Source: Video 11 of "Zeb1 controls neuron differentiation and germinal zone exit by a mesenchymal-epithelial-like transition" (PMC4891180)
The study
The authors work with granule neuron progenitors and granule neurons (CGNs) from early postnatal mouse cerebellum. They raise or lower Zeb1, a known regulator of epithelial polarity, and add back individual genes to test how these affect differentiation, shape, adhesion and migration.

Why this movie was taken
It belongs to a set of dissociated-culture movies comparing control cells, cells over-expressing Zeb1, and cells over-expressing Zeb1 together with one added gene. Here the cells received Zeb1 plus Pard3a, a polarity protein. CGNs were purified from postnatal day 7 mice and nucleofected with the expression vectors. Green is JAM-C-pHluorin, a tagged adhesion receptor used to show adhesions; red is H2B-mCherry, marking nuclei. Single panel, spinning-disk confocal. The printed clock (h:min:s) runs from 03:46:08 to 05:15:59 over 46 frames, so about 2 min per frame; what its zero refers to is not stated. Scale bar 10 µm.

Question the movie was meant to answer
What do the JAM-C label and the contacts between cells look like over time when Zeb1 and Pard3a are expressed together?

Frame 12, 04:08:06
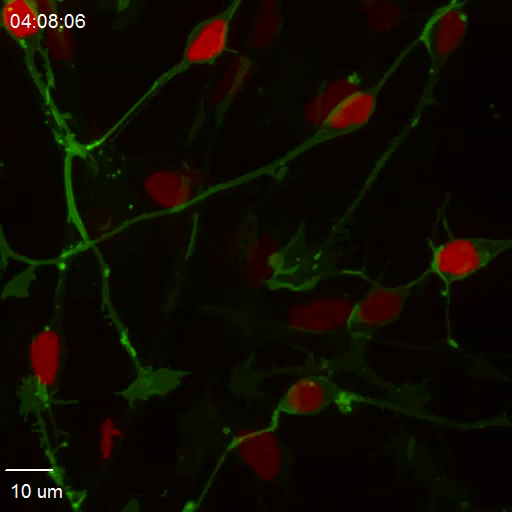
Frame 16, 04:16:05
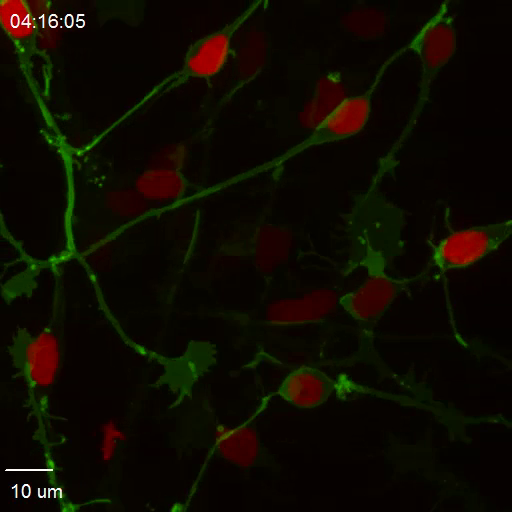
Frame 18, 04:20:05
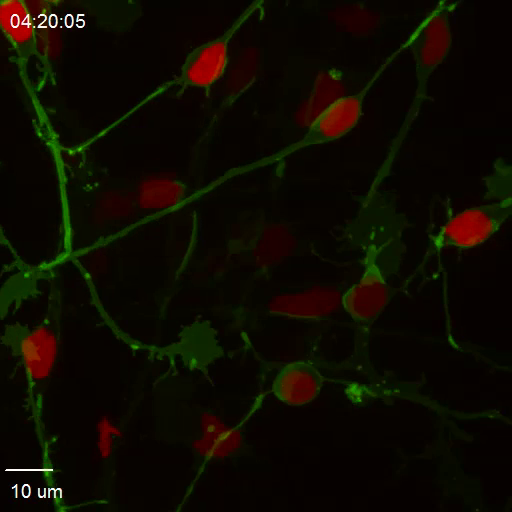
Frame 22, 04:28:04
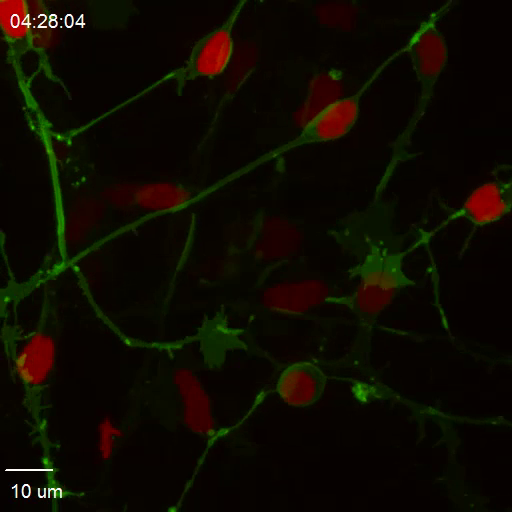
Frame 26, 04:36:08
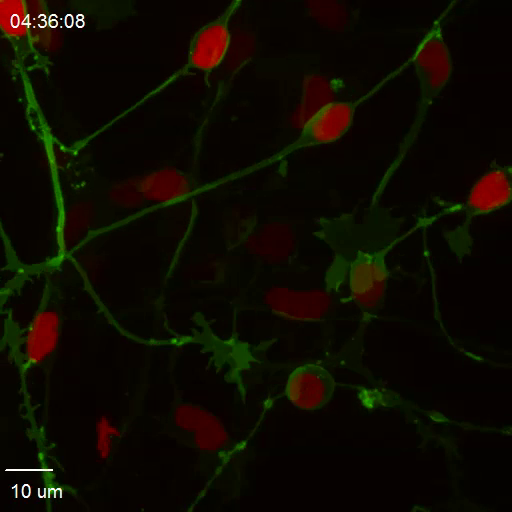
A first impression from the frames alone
The segment between the two durable contacts lengthens then shortens, inversely to JAM-C at the junction. By eye, the node-to-node segment grows from about 20 µm (frames 1-12) to about 27 µm near frame 22, then shortens to about 17 µm by frames 37-43. The junction loses JAM-C around frames 18-26 and regains it from about frame 30, as the segment shortens. The notes record the shift and the JAM-C change separately but do not link them. The crossing may slide along the bundle as neurites zip and unzip, known in other cultured neurons, or stretching may dilute surface JAM-C. Either would make a lasting contact a sliding, mechanically graded one, so persistence alone would be a poor measure of adhesion strength.

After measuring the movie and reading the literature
Two neurite contacts move apart, then together
In one bundle of young cerebellar nerve fibres, the stretch between two lasting contacts grew from about 21 to 27 micrometres and then shrank to about 19 or less without the shaft dimming as a simple stretched cable would; the contacts probably slid along the fibres, but one movie cannot prove it.

First, what could not be tested: this movie has no membrane marker, force readout or depth data, and my test for sliding against stretch worked in only one of four time windows. During the lengthening itself it was inconclusive.

Neurites of young granule neurons hang together in bundles here. In one bundle, the distance between a JAM-C-bright junction and a crossing with another neurite rose from about 21 to 27-28 µm and fell to about 17-19 µm by frame 38. Automatic and manual tracking agree, and the reference nuclear body does not drift with it.

JAM-C at the junction also falls and recovers, but not as the first reader described. Most of the peak loss came before the lengthening, and at the same length of 21.9 µm the junction read 399 early and 281 later. Integrated signal and length are anticorrelated in level (r=-0.83, surrogate p=0.012), but the peak measure does not pass the same test (p=0.34) and frame-to-frame changes are unrelated. What disappears is mainly a broad, bright web; I cannot separate receptor density from membrane shape.

Simple stretch dilution does not fit. When the segment grew 1.24-fold, shaft signal per micrometre stayed at 1.01-fold, where dilution predicts 0.80. Sliding fits better: the upper attachment moved about 5 µm relative to nearby puncta and returned, and in frames 31-39 the shaft texture kept its scale (0.97) while the segment shortened to 0.81. Against it, a bright bead kept roughly the same fractional position, windowed shifts grew with distance as uniform shortening would produce, and the other texture windows fit no simple model. I put sliding at 65% and shaft stretch or shortening without dilution at about 25%.

One of four other JAM-C movies opened has a comparable case: in Video 10 a bright node halves as its segment grows from about 13 to 18-20 µm. It is a single step without a frame-to-frame correlation.

The source paper says only that contacts and JAM-C adhesion levels were restored; the figures viewed show no contacts over time. The nearest paper opened, PMC5478281, already describes zippering with vertices moving at about 1 µm/min, and axon stretching too. PMC4289176 already shows JAM-C contacts are dynamic in these neurons.

So this is probably a labelled example of known zippering in another cell type. That a lasting contact can still move is seen; that its adhesion is mechanically graded is not. More junctions, with a separate membrane marker, are needed.

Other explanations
(1) Stretch that dilutes JAM-C: about 7%. Density x1.01 observed against x0.80 predicted, and junction loss precedes lengthening. 
(2) Stretch or shortening of the shaft without dilution (membrane added or exchanged), alone or mixed with sliding: about 25%. For: the bead fraction and the shift gradient above; JAM-C-pHluorin recovers in about 2 s in FRAP in the soma and leading process (PMC4289176), so density is an imperfect strain gauge. Against: frames 31-39 texture scaling 0.97. 
(3) Link between JAM-C and length is coincidence, the web changing by itself (compatible with sliding): about 50%. For: no frame-to-frame correlation, loss leads lengthening, peak p=0.34. Against: integrated p=0.012 and one similar case in Video 10. 
(4) Focus, overlap or bundle rotation as main cause of the JAM-C change: about 15%; not testable without a membrane marker or z data. Shaft brightness is steady. 
(5) Drift, bleaching, display: under 3%. 
(6) Mechanically graded JAM-C adhesion: about 7%; no force readout.

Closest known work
PMC5478281 (axon shaft zippering, eLife 2017; passages opened), nearest: axon shafts zip and unzip, vertices move at about 1 µm/min, set by tension and adhesion; axon stretching is also reported there. Differs: olfactory explants, and no tagged adhesion receptor in the passages read. PMC4289176 (Neural Dev 2014; passages opened): same probe and cell type, JAM-C contacts remodel, somas slide past adhesions, FRAP half-time about 2 s. Differs: soma and leading process, not neurite-neurite nodes. PMC4699001 and PMC8843091: not opened, abstract openings seen in a check (zippering in culture; adhesion-driven zippering in C. elegans). Left as new: JAM-C signal at a moving granule-neuron node, 1 full cycle plus 1 one-way case.

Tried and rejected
Simple dilution by stretch (density test). Drift and bleaching. A tight frame-by-frame link. Lag analysis: integrated signal r=-0.86 at an offset of 2 frames, hardly different from zero lag, so no lead is claimed from it. Windowed texture shifts as proof of sliding: withdrawn, since the result is graded with distance and fails a positive control in frames 18-24. Affine texture test: kept only for frames 31-39. Descending bead as a fixed mark: dropped, because it moves from about -14 to 0 µm and jumps at frames 10-11, probably a switch of bead. First texture script crashed and was rerun.

